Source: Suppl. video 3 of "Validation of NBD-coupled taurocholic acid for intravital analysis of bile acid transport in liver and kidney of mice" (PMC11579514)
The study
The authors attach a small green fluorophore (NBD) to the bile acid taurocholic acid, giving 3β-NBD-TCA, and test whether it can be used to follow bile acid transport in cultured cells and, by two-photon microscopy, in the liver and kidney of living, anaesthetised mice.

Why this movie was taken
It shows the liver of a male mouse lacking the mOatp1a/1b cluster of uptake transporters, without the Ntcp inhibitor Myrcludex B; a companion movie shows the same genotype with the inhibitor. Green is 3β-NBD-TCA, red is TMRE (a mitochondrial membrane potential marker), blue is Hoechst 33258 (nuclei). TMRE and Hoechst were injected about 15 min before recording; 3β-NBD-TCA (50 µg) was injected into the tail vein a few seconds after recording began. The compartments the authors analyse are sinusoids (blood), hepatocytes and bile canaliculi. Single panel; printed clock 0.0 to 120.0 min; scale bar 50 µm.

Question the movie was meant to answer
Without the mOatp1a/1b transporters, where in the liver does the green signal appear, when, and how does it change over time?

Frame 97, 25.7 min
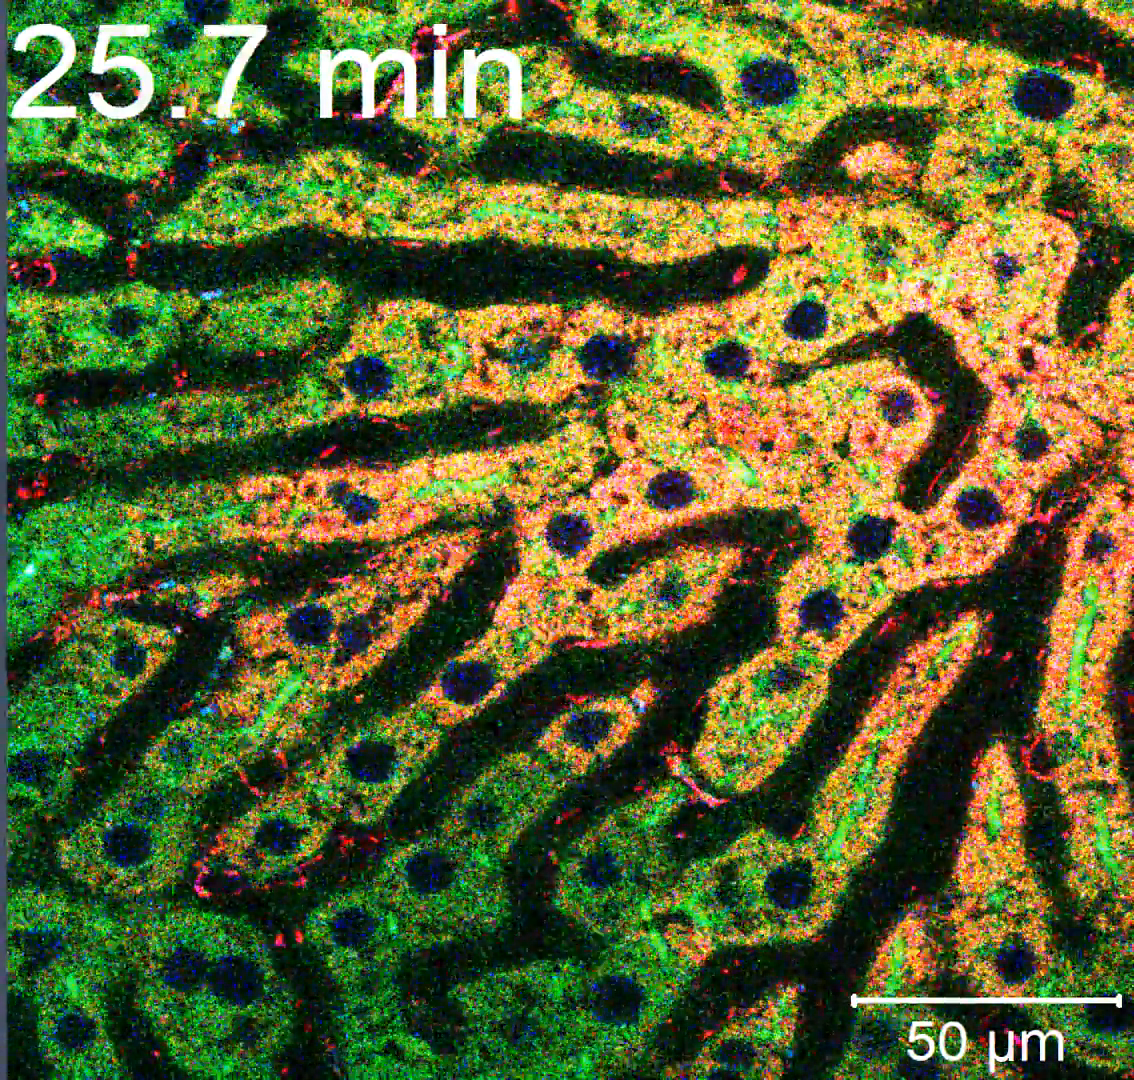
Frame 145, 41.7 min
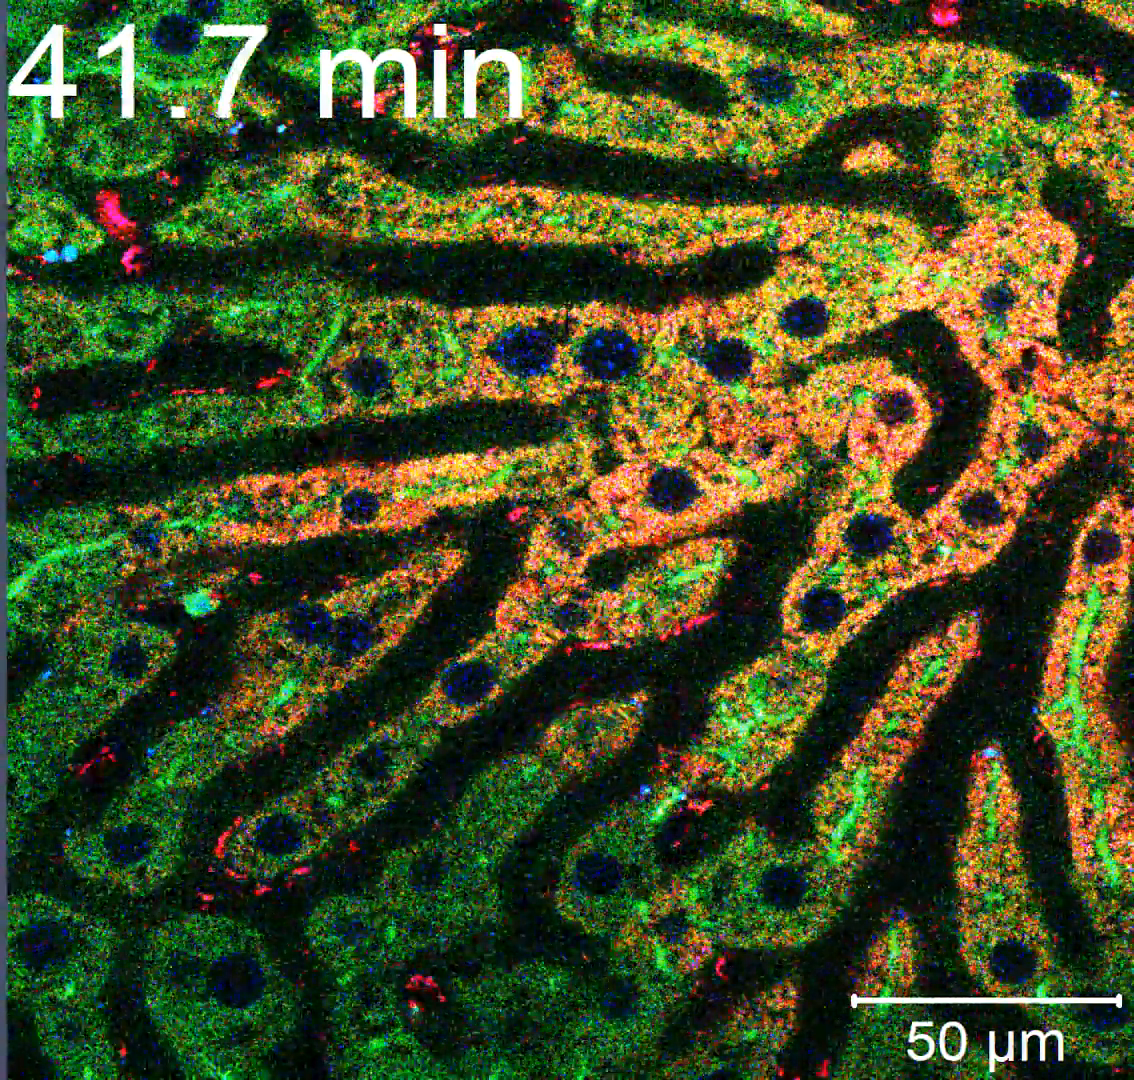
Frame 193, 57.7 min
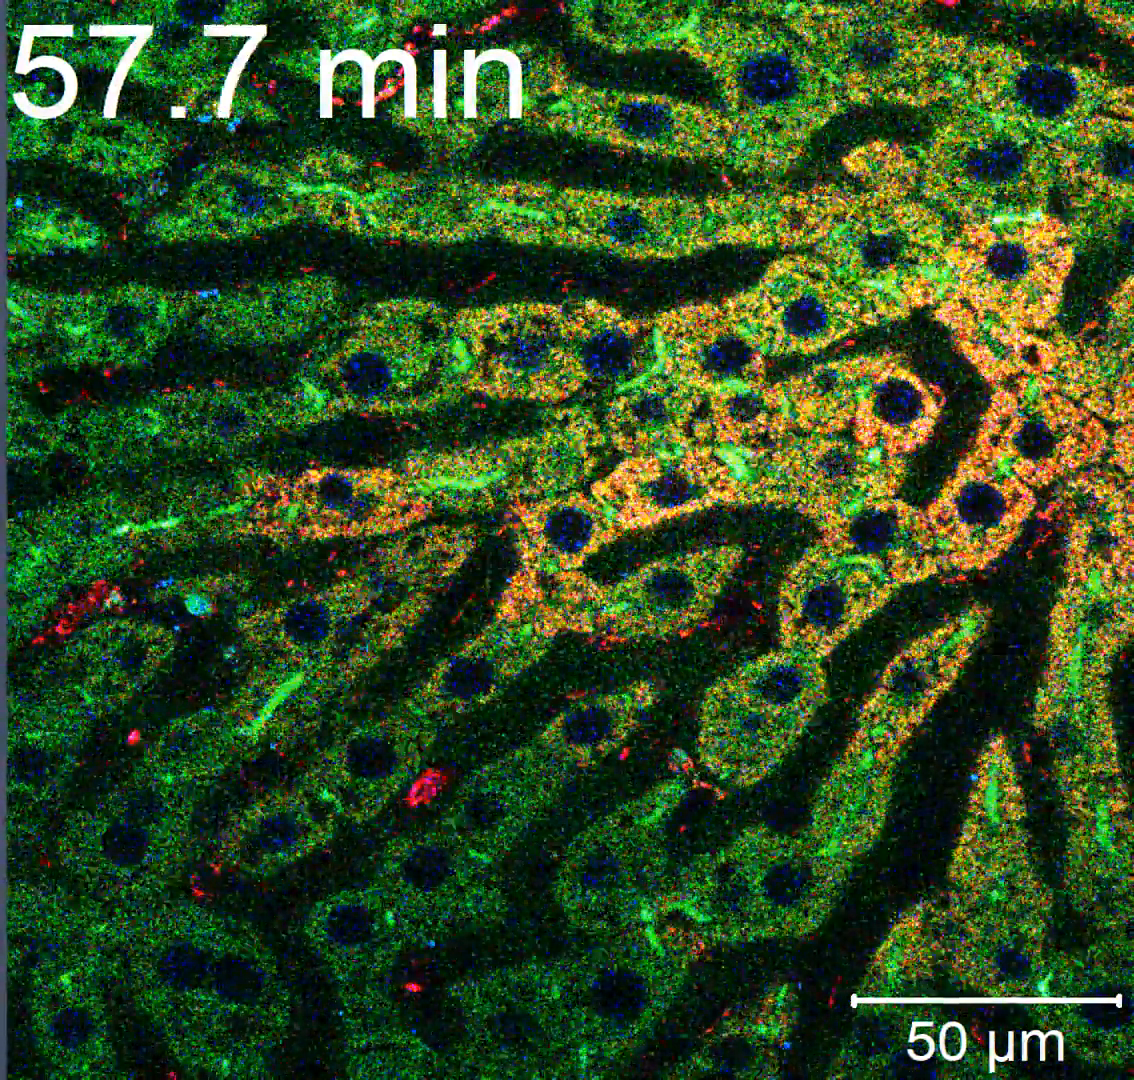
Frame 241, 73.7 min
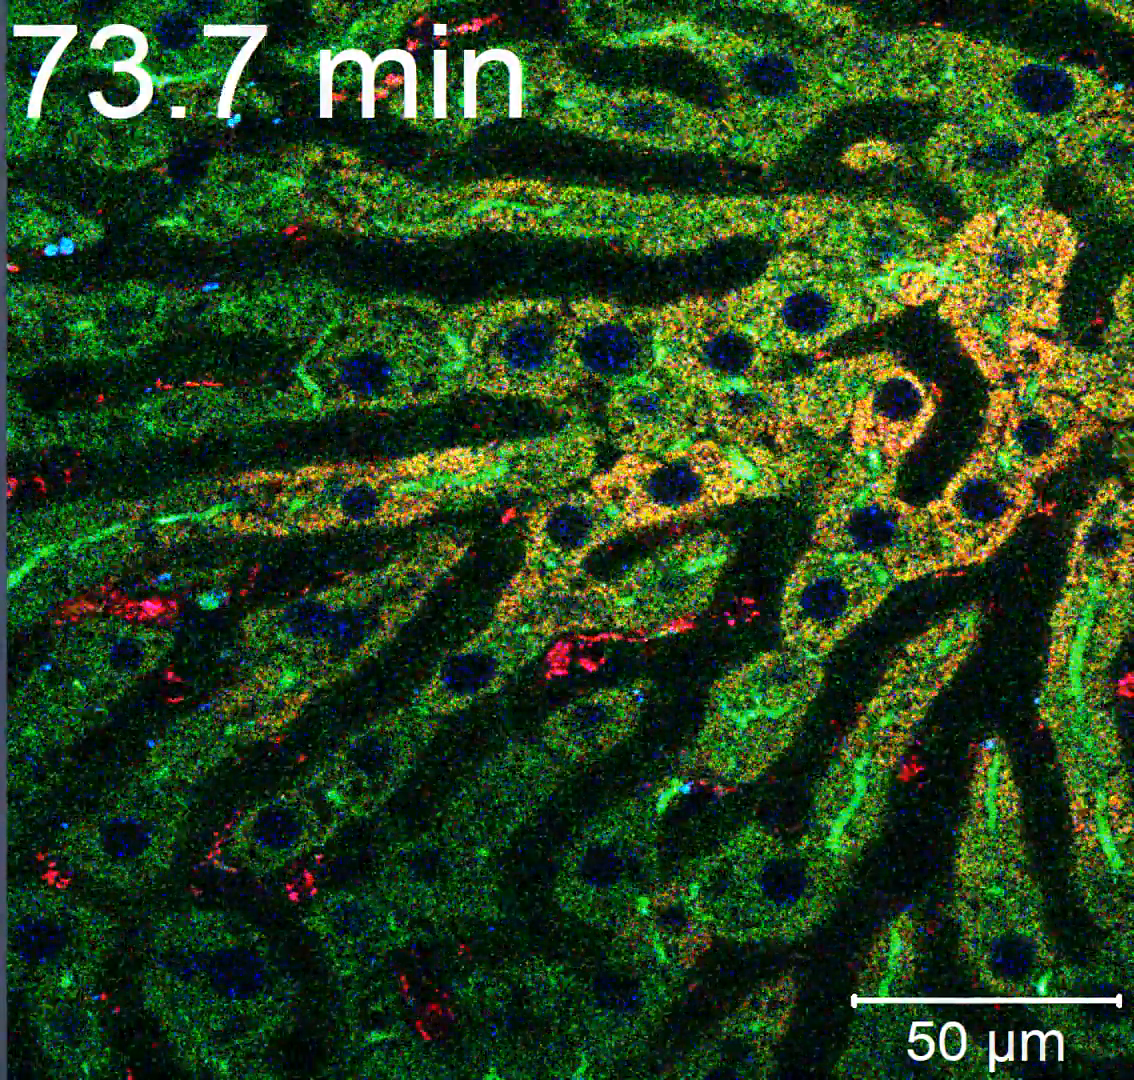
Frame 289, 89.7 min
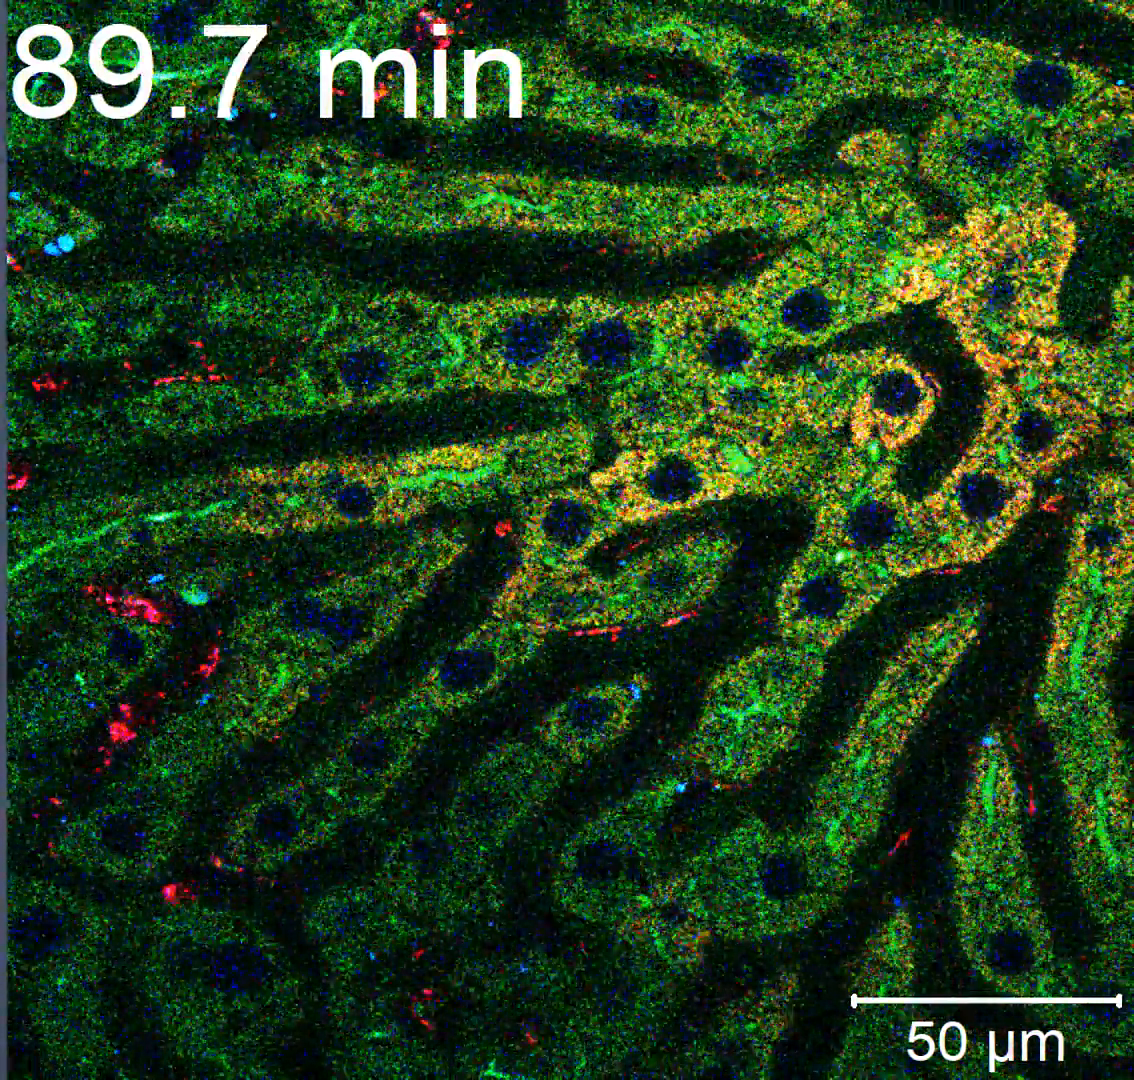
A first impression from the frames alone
TMRE-bright mobile cells repeatedly gather at one spot, beside a persistent compact body. Frames show TMRE-bright bodies near the same stretch of sinusoid at 15.0, 18.7 and 22.4 min, at 51 to 58 min, in most sampled frames from 69 to 91 min, and again from 98 to 120 min. Their arrangement changes each time. From about 30 min a compact Hoechst- and NBD-positive, TMRE-negative body sits next to them and stays in place. The notes treat the body and the mobile cells separately, but their proximity may be meaningful. Inference: phagocytes may be attending a dying or dead cell, or debris, or one Kupffer cell may live there and carry the autofluorescent body. Gatherings at 15 to 22 min come before the body is clearly in view, so the body may already have been present out of plane, or the site may simply be a narrow junction where cells pause.

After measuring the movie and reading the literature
Crawling cells revisit a liver vessel fork
At one vessel fork in one living mouse liver, TMRE-bright cells came near a small glowing body in ten separate episodes, but other forks were as busy for the first hour and similar bodies did not generally have more cells around them.

Not tested here: which cells these are, whether the body is dead, and whether the cells respond to it. There is no lineage or death marker, no z-stack, and only one such site in one mouse. Dwell time of single cells could not be measured; visit fraction at matched junctions was used instead, and it did not favour this site during the first hour.

What is seen: TMRE-bright objects come within 12 um of a compact green-and-blue body in 17 runs, 10 of them lasting seven frames or more, with changing arrangements. The body is 4-5 um across and brighter in blue than hepatocyte nuclei.

The link between cells and body is weak. The body comes into view while the imaging plane changes and a neighbouring body fades. One of the ten gatherings started before that. The busiest stretch lies 17-21 um to the left and was busiest before the body was visible. Compared with 47 other junctions the site ranks 12th, 14th, 3rd and 3rd through the movie; with persistent red removed, 10th, 5th, 4th and 1st. The late rise is the best evidence for attraction, but fading TMRE against a fixed threshold confounds it. In all four liver movies, compact green-blue spots as a group have no more mobile red around them than random sinusoid points.

One further feature deserves caution. The body shifts about 3 um relative to a nearby blue spot, is out of plane from about 78 to 84 min, and is dimmer when red is near (rho -0.45). This would fit cells pushing a loosely held body. Yet it stayed visible in 21 of 28 sampled frames with red nearby, and was missing in frame 267 with no red close by. Local focus change remains possible.

Green-blue spots exist before the tracer arrives in four of four liver movies. In the knockout plus Myrcludex movie, globules of this kind surround a nucleus inside a branched TMRE-positive cell; the wild-type movie has a similar body beside an apparently resident red cell. I infer an inclusion of a resident cell, or debris, at a fork where sinusoidal cells dwell. Inspection of a dead cell is not excluded.

The paper uses TMRE and Hoechst as morphology stains and plots compartment averages; Figure 6 and the text searched do not mention this. Labelled leukocytes clustering on Kupffer cells or dead cells are well known. What remains is a single unlabelled example of a known kind.

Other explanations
1) Phagocytes or leukocytes inspecting a dead cell or debris, about 20%. For: 10 longer episodes, red edge beside the body in one plane (frames 253-257, 275), shift of about 3 um, late rank 1. Against: gathering before the body is visible, offset peak, no attraction to similar bodies in 4 of 4 movies, body visible in 21 of 28 frames with red nearby, still present at the end.
2) Coincidence plus local or global focal drift, about 17%. For: n=1; onset coincides with a plane change; the body was missing at frame 267 with no red within 20 px; dim at frames 356 and 366 with no red nearby. Against: high late rank, shift larger than that of nearby fixed spots.
3) One mobile Kupffer cell carrying the body, about 3%. Against: the body stays within about 4 um and is often without nearby red (sampled frames 181-196, 281-286).

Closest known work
PMC7527534 (opened, passages read), the nearest: a review of live liver imaging. iNKT cells patrol sinusoids and form clusters at bacteria-loaded Kupffer cells; neutrophils and monocytes crawl to and cluster at necrotic cells. Same: crawling intravascular cells clustering at a fixed target. Differs: labelled cells, infection or injury. Left as new: only one unlabelled example in a nominally uninjured liver.
PMC5341010 (opened by passage): same institute, intravital imaging; returned passages do not deal with these cells.
Not opened, abstracts only: PMC6868070 (liver efferocytosis) and PMC5742122 (patrolling monocytes); PMC13303679 and PMC11999924 (lipofuscin, vitamin A autofluorescence), a check.

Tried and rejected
Body as a general attractor: not supported in 4 of 4 liver movies; the spot detector also accepts canaliculi and droplets, so this is a weak null, although the same measure does place this body at the 97th percentile. Body as a late arrival: not separable from a focus change. Unique hotspot: rejected for the first hour; (445,130) and (292,375) are busier in several windows. Clearly different depths: not supported, since body and red edge share a plane in frames 253-257 and 275, but there is no z-stack. Contact as the cause of disappearance: not established (21 of 28, frame 267). Green of this body as tracer uptake: undecided, as there is no pre-injection view of its plane. Single-cell dwell times: not measured.

